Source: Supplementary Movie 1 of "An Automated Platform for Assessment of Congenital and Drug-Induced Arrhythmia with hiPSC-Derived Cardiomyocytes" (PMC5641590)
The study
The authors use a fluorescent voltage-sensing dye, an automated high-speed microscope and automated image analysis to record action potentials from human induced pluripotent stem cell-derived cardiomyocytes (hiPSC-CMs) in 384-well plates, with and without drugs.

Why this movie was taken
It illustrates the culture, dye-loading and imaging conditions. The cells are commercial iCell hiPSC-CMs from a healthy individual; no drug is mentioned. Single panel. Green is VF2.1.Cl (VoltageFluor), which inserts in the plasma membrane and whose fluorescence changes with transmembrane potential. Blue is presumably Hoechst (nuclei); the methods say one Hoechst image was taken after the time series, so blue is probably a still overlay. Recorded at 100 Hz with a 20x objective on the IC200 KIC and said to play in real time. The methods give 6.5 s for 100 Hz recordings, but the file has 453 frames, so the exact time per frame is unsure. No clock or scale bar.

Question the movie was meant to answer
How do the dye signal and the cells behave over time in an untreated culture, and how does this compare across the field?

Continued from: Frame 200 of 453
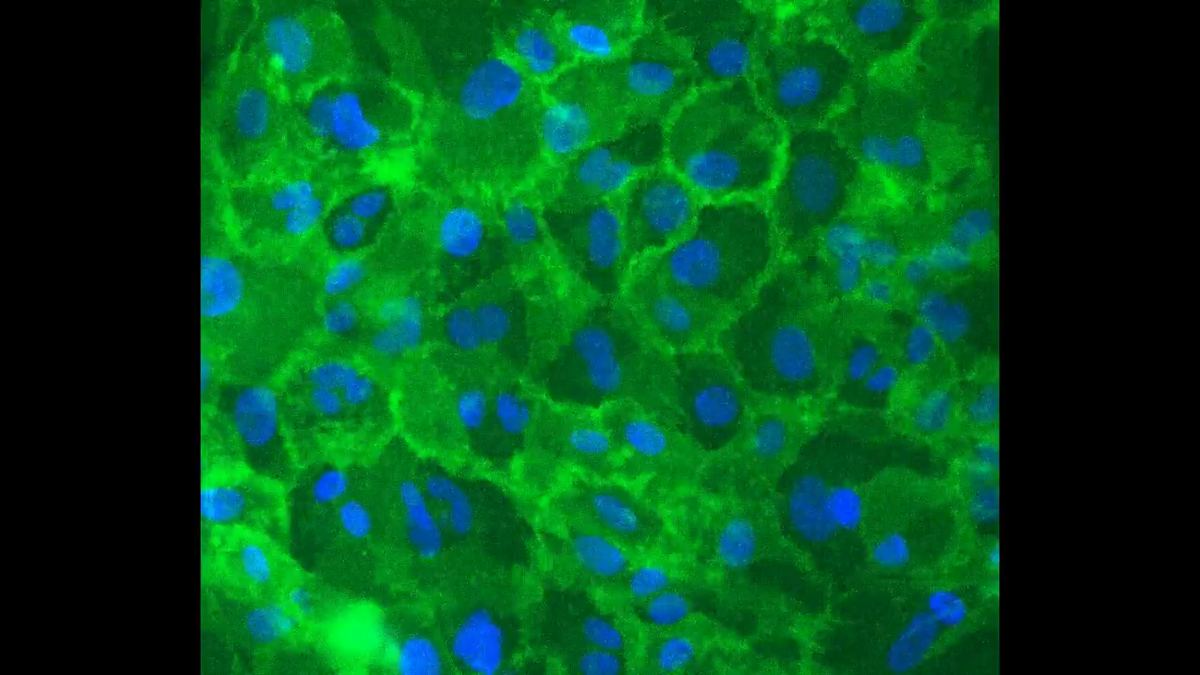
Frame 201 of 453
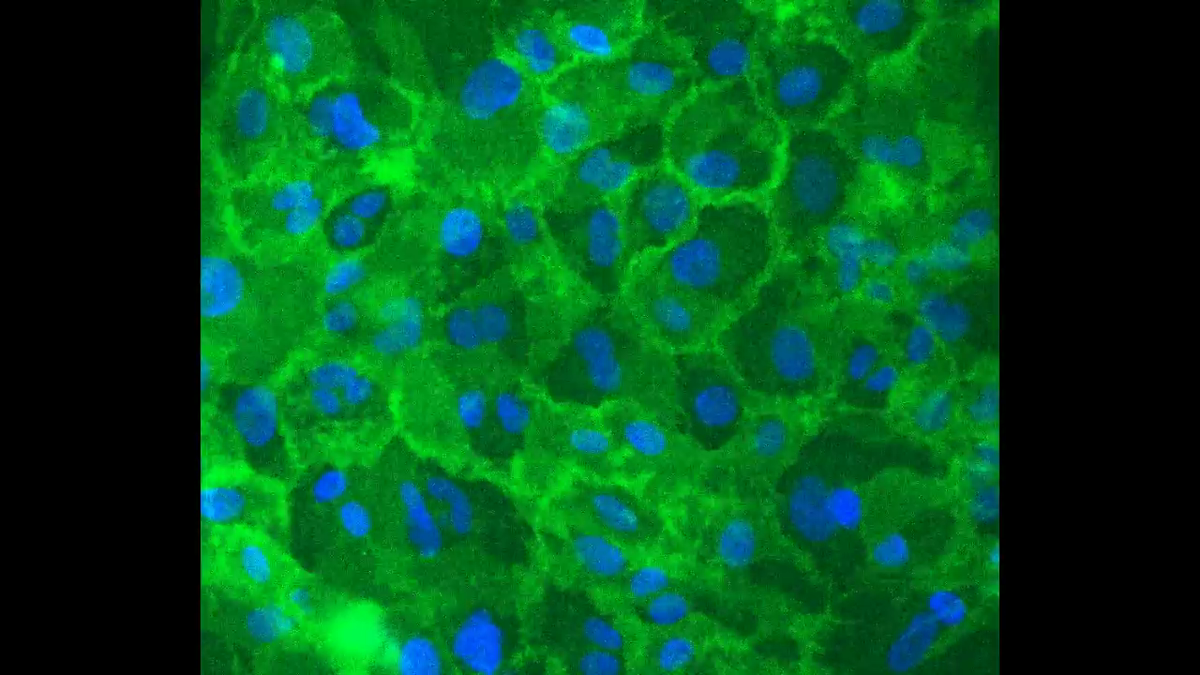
The sheet is completing its second upstroke. VF2.1.Cl rises by about another fifth of the climb over most cells, mainly across the broad membrane and less along the already bright borders, and is now about 93% of the way to its peak.

With the first rise at frame 199, this upstroke spans three frames, roughly 30 to 40 ms, as the first one did. An instantaneous upstroke caught partway through an exposure would fill only two, so the repeat favours a slower rise, probably with partly inactivated Na+ channels and a larger share of L-type Ca2+ current. Lags of a few milliseconds between regions, and video compression, could smear a faster one slightly.

The signal builds rather than falling back. The small paired-nucleus cell stays dark, and borders hold position, so no shortening is detectable yet.

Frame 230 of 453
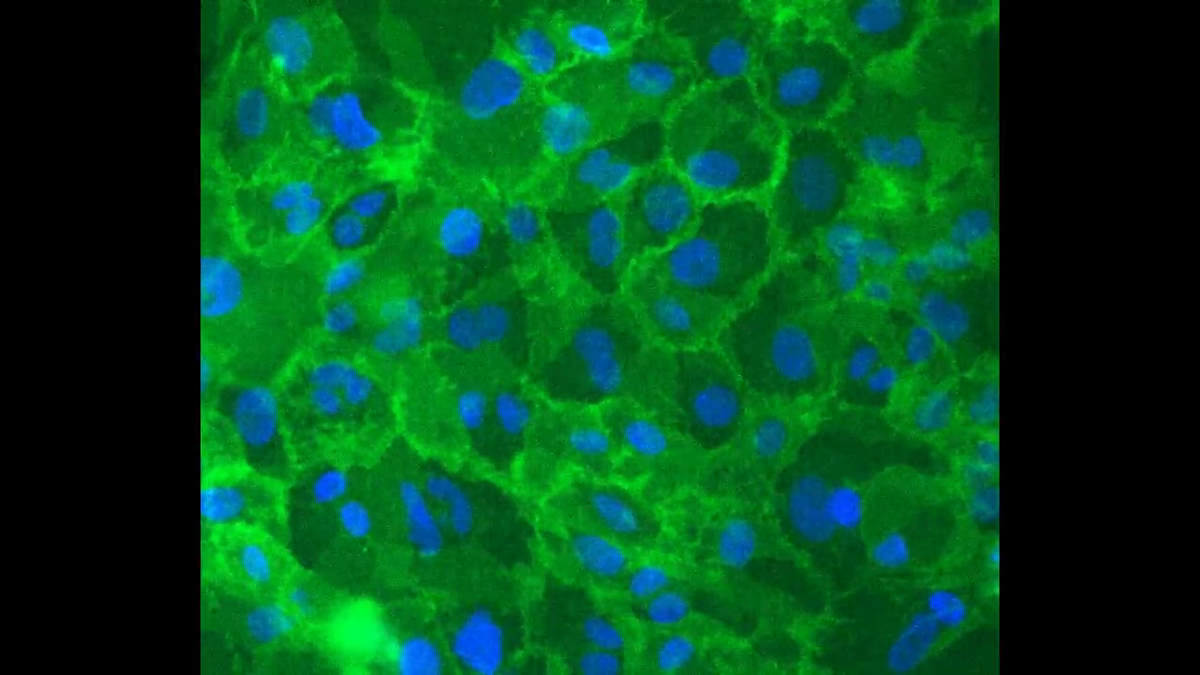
The sheet has passed its second plateau, is repolarizing, and contracts again. VF2.1.Cl stays high over most cells for roughly the first 10 frames, then fades gradually across the broad membrane, with about 60% of its rise left 0.29 to 0.4 s after the previous frame. At about the same delay after the first upstroke the cells had also faded visibly, so the two action potentials are similar in duration. L-type Ca2+ current is probably giving way to IKr, as before; no cell visibly holds its plateau or re-brightens, so there is no sign of an early afterdepolarization.

The fade again follows the upstroke after a long diastole, which further argues against bleaching. Borders around the small paired-nucleus cell and near the crescent-shaped nucleus shift again, starting about 7 frames after the upstroke and reaching their greatest displacement at about 29 frames. Size and direction match the first beat closely across the whole sheet. A movement that repeats so exactly, each time lagging the voltage, is best explained by Ca2+-driven shortening, with weakly responding cells perhaps tugged by neighbours. Return to rest is not yet shown.

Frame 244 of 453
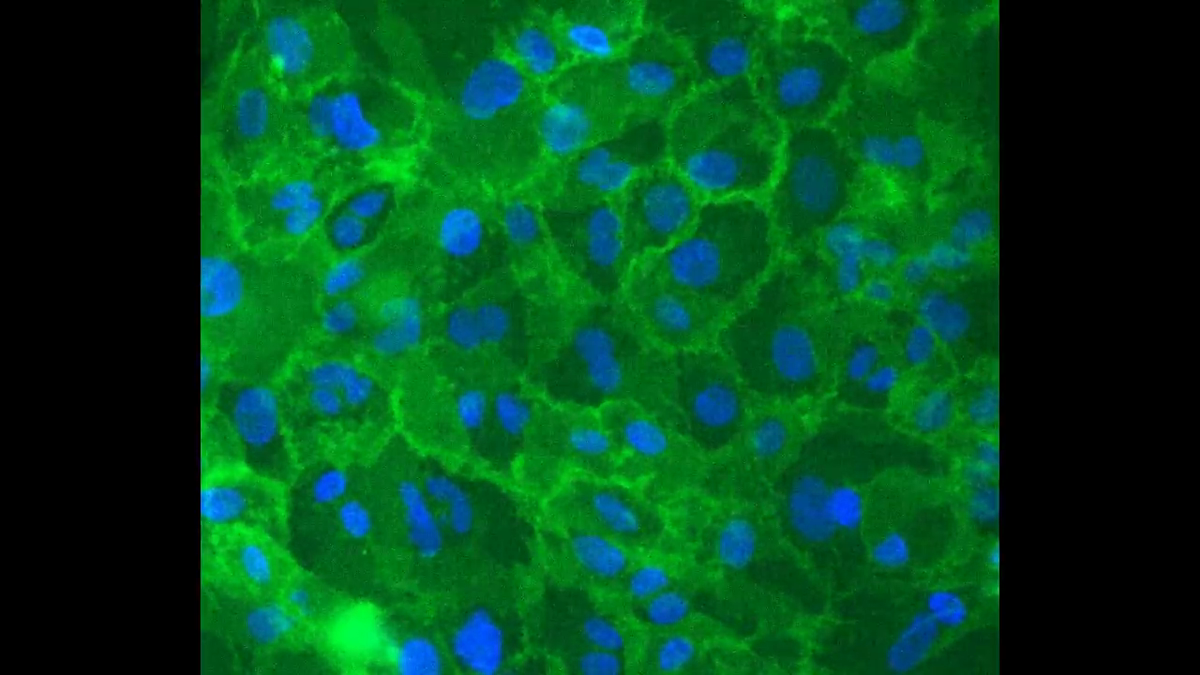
The sheet is still repolarizing from its second action potential and is relaxing. VF2.1.Cl fades further over most cells during these 0.14 to 0.2 s, gradually and without a sudden drop, leaving about 30% of its rise. The cells are now about 0.44 to 0.63 s past the second upstroke, and at nearly the same delay after the first they had a similar fraction left, so the two beats repolarize on the same schedule.

That repeatability suggests the long diastole lets L-type Ca2+ channels recover and IKr deactivate before each beat, so both start from similar conditions. IKr is probably carrying most of the repolarizing current, with IK1 adding a little as the membrane grows more negative.

No cell re-brightens or visibly lags, as expected with gap-junction coupling. The small paired-nucleus cell stays dark, but its outline and the nearby borders slide back by more than half of their displacement, so the myofilaments are letting go as Ca2+ is presumably cleared. A level baseline is not yet shown.

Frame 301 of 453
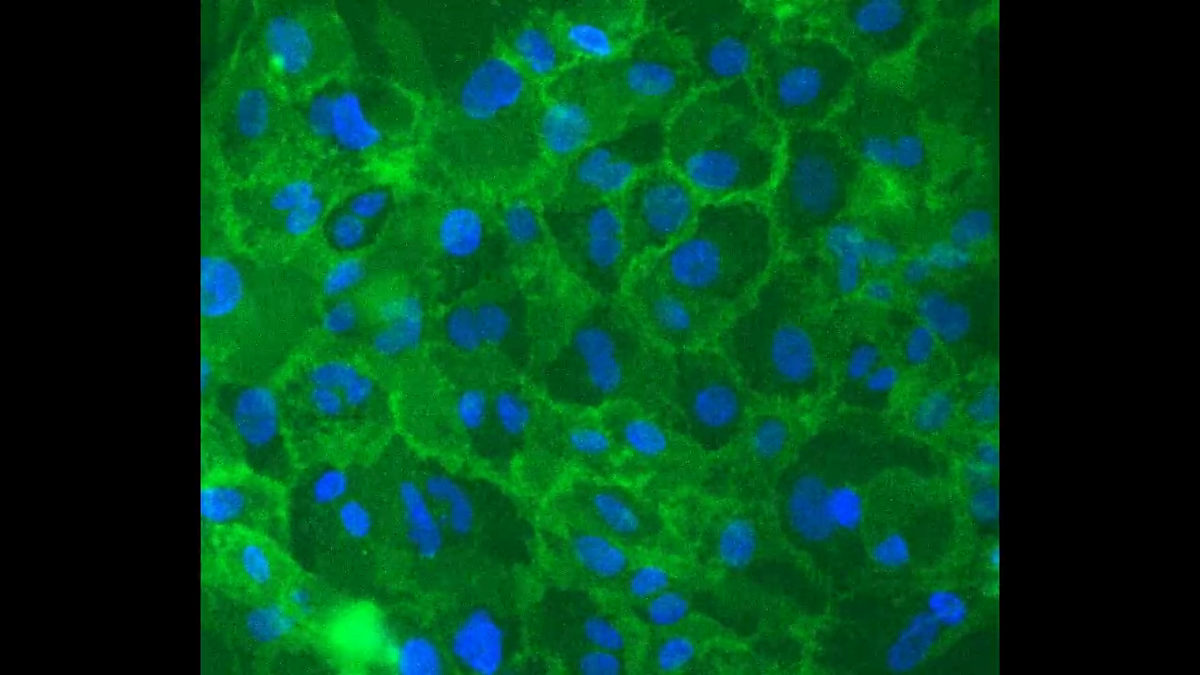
The sheet completes its second repolarization and relaxation, and returns to diastole. VF2.1.Cl dims further across the broad membrane in roughly the first 15 to 20 frames, then stays nearly level for the rest of this 0.57 to 0.8 s interval, supplying the baseline missing at frame 244. The first beat settled at about the same delay and to the same level, so the whole sequence of upstroke, plateau, fade and rest has now repeated, as expected from an intact, undrugged set of currents. Borders finish returning about 57 frames after the upstroke, so the contraction cycle has repeated too.

IKr is probably deactivating while Na+ and L-type Ca2+ channels recover, leaving weak IK1 opposed by small inward currents. The slow depolarization has hardly begun: the signal creeps up by only 1 to 2% of the action potential's amplitude. No cell brightens alone, so there is no visible delayed or ectopic beat.

The sheet is now about 1.0 to 1.4 s past its second upstroke. If the pacemaking is regular, the next should come near frame 348, a direct test of rhythm.

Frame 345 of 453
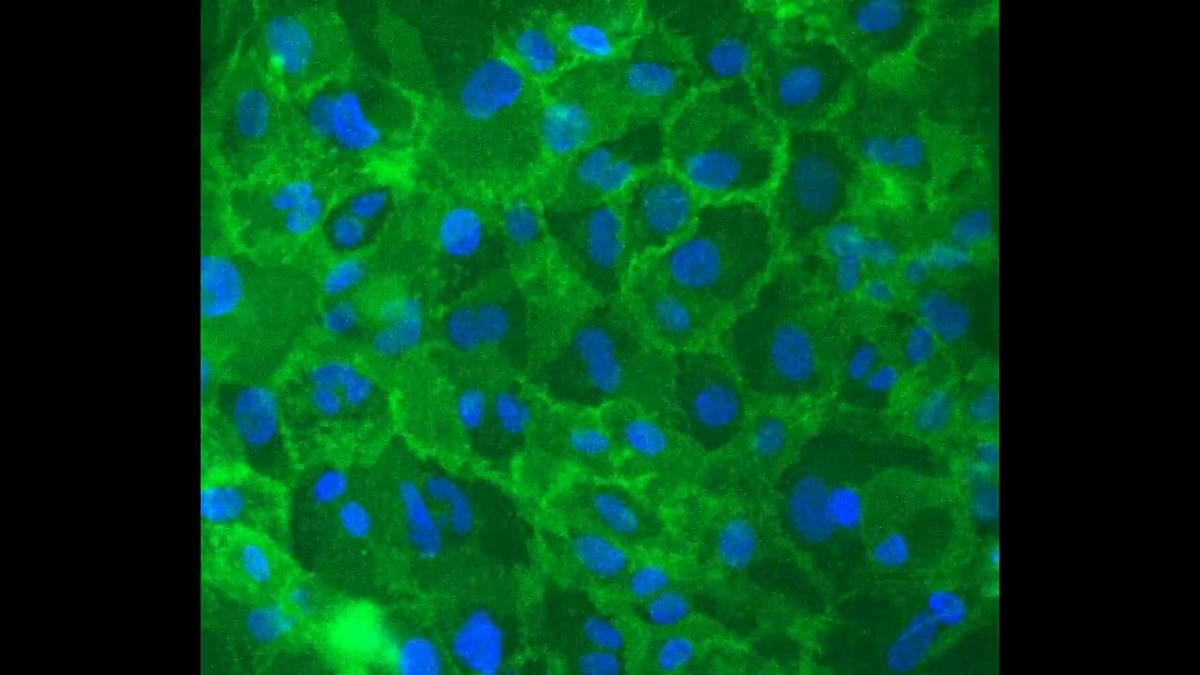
The sheet depolarizes slowly through most of this 0.44 to 0.63 s interval, then reaches the foot of its third action potential. The field-average VF2.1.Cl creeps up by about 2.6% through frame 343, roughly 15% of the action potential's amplitude and accelerating as before the earlier beats. It then rises faster over the last two frames, across many cells and their borders. Slow inward currents have probably carried some pacemaking region to threshold, where Na+ and L-type Ca2+ channels take over. Only about 15% of a full upstroke has happened so far, so the next frames must show the main rise.

If it continues, this upstroke starts about 145 frames after the second, slightly ahead of the predicted frame 348. The rhythm would then be close to regular, with the small difference fitting ordinary variation in diastolic depolarization rather than a premature beat. No single cell visibly leads. The small paired-nucleus cell remains dark, and borders show no shortening yet.

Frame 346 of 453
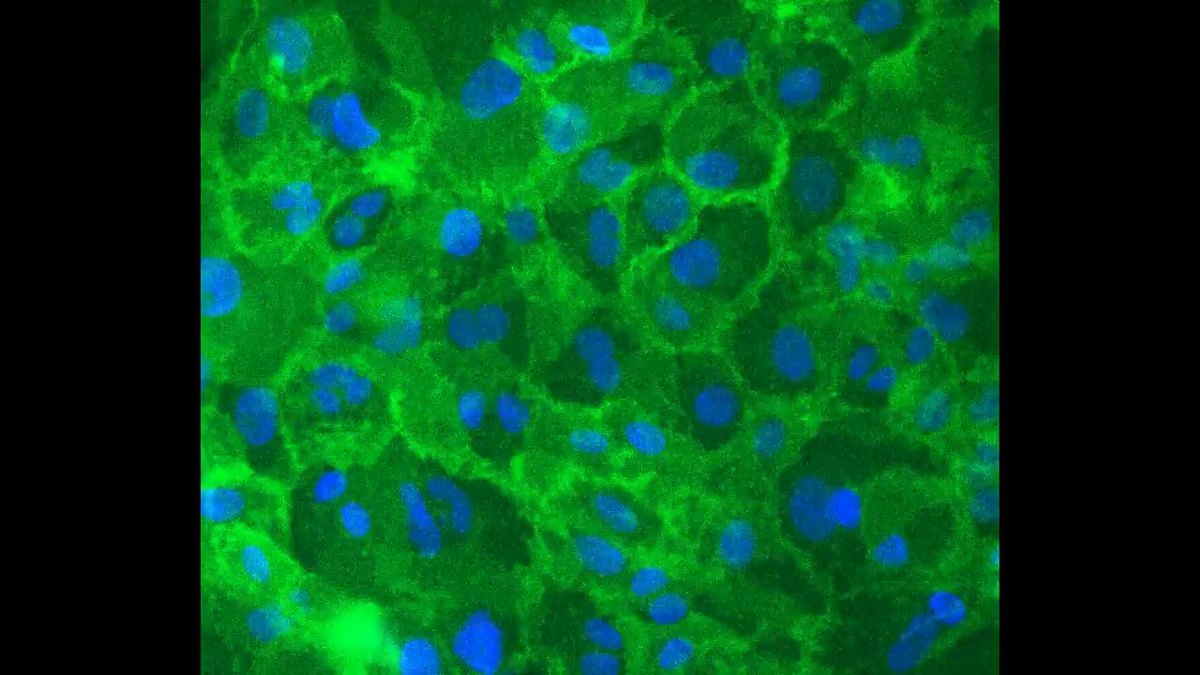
The sheet now fires its third action potential. VF2.1.Cl brightens clearly over most cells and their borders within one frame, about 10 to 14 ms, which carries it to about 80% of its climb. That is too fast for diastolic drift and consistent with regenerative Na+ current, probably with L-type Ca2+ current. This step is steeper than in the first two beats, but it arrives with a burst of grain, so compression may have held back part of the rise and released it here.

Matching the half-rise of each upstroke gives cycles of about 149 and 146 frames, or roughly 1.5 to 2.1 s each. The two intervals differ by only about 2%, which suggests regular pacemaking without drug, though two intervals are few.

Most of the field brightens together, again with the side opposite the bright patch ahead by roughly half a frame, as expected from fast gap-junction conduction along a stable path. The small paired-nucleus cell and the darkest part of the large multinucleated area respond weakly but on time for a third beat, favouring a lasting difference in dye content or excitability. Borders hold position, so shortening is not yet detectable, and the plateau remains to be shown.

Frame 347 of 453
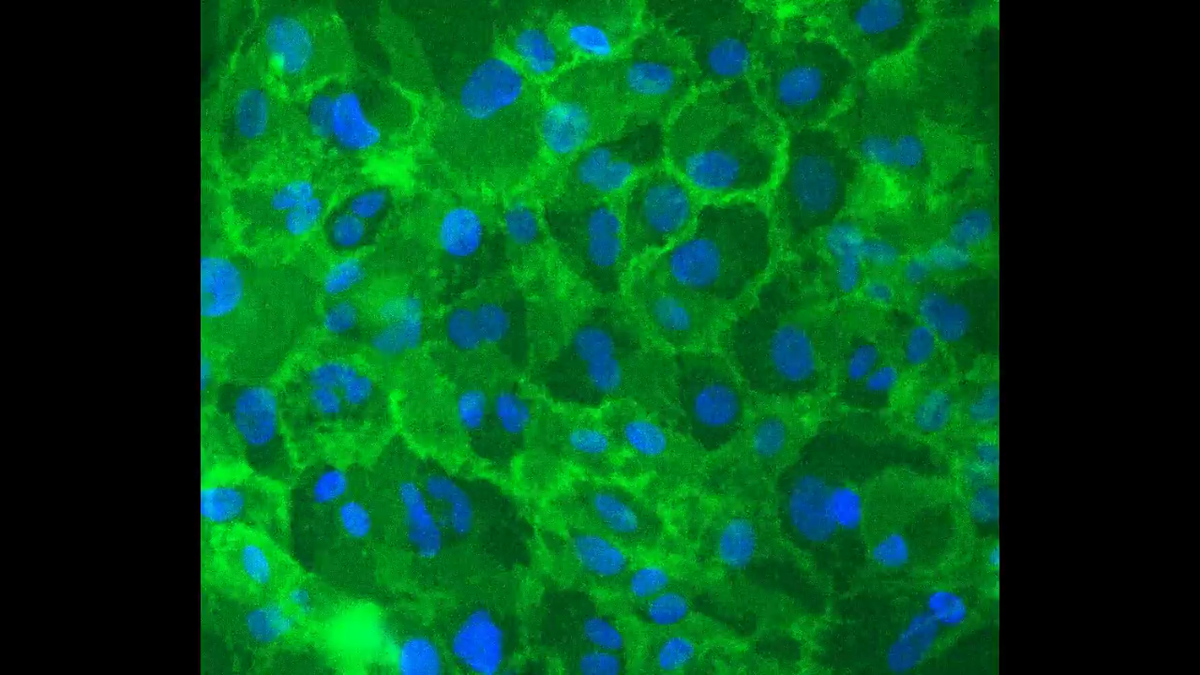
The sheet is still climbing toward its third peak one frame (about 10 to 14 ms) after the steep step. VF2.1.Cl gains about another tenth of the upstroke across the broad membrane and borders, a rise that shows in the field average although the smoother grain hides it by eye, and is now about 93% of the way up. A signal that keeps building instead of falling back supports a real action potential, though the plateau itself needs a longer look.

After each of the first two steep steps the signal also climbed further, so the third beat agrees with a rise spread over several frames. The late part of the climb is probably carried mainly by L-type Ca2+ current as Na+ channels inactivate; the same current holds the membrane depolarized and triggers Ca2+ release.

The small paired-nucleus cell and the darkest part of the large multinucleated area stay dim. Borders hold position, as expected if shortening lags the voltage change.

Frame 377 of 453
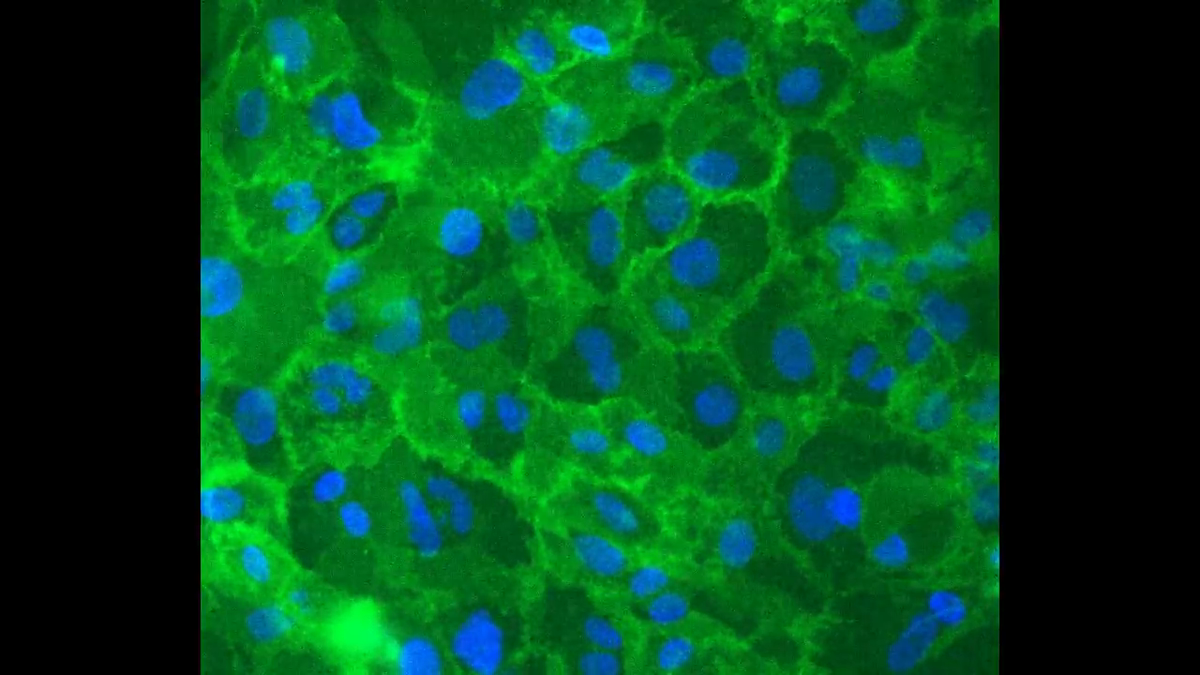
The sheet has held its third plateau, is repolarizing, and contracts once more. VF2.1.Cl peaks a few frames after the steep step, stays high for roughly the next 10 frames, then fades gradually, with about 60% of its rise left 0.3 to 0.42 s after the previous frame. The first two beats had faded similarly at this delay, so L-type Ca2+ current is probably giving way to IKr on the same schedule. No cell re-brightens.

Borders shift from about 9 frames after the upstroke and are most displaced at about 25 to 29 frames, just before the end of this interval. Around the small paired-nucleus cell, its dark outline, the neighbouring bright membrane patch and the border near the crescent-shaped nucleus move together, while borders elsewhere move in other directions. Fading alone would not displace them, and the whole pattern matches the first two beats closely, so Ca2+-triggered shortening is the best explanation. Borders do not all peak together: the outer border of the cell with the clover-shaped nucleus peaks about 15 frames before the membrane beside the bright patch, so cells pull in sequence although they depolarize together. The weakly responding paired-nucleus cell may be pulled passively by its neighbours.

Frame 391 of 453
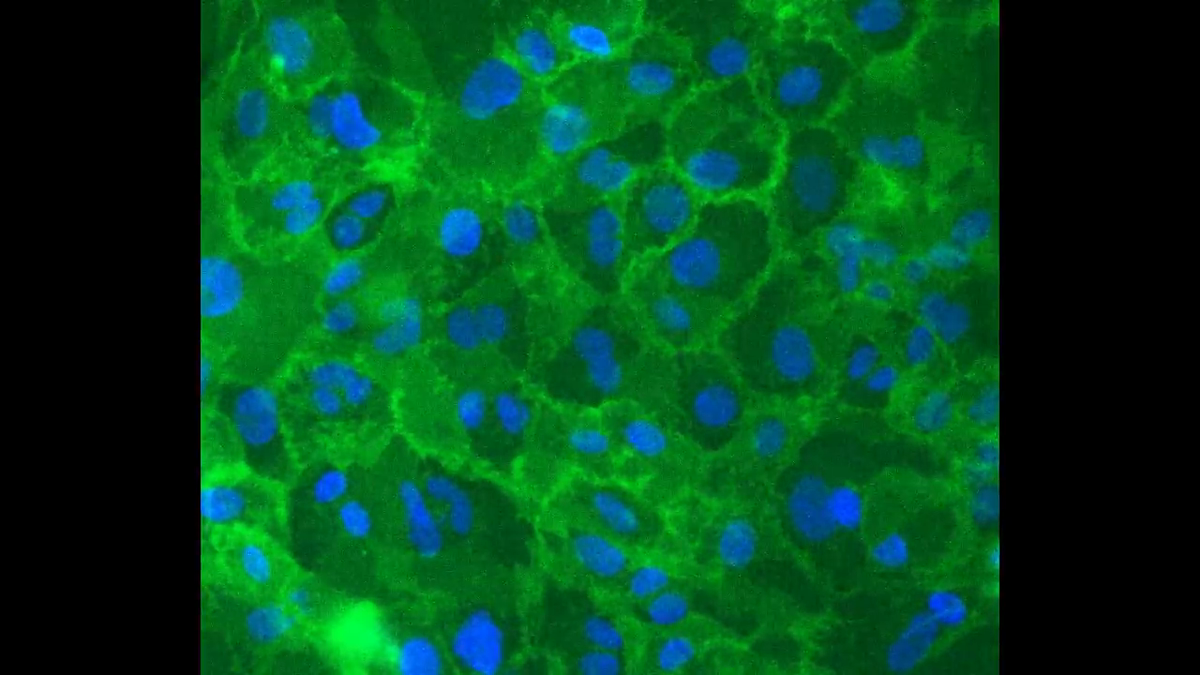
The sheet continues to repolarize from its third action potential and is relaxing. VF2.1.Cl fades gradually over most cells during these 0.14 to 0.2 s, until about a quarter of its rise remains. The cells are now 45 frames past the upstroke, about 0.45 to 0.64 s, and the first two beats had nearly the same fraction left at this delay. Three beats on one schedule suggest that IKr, with growing help from IK1, recovers the membrane in much the same way each time. No cell re-brightens or visibly lags.

The outline of the small paired-nucleus cell and the other shifted borders move back by more than half of their displacement, as they did after the first two beats. In other cardiomyocytes, relaxation follows the voltage because SERCA and Na+/Ca2+ exchange must first clear Ca2+. The cells here are still partly shortened, so some Ca2+ is probably still bound to the myofilaments. A level baseline is not yet shown.

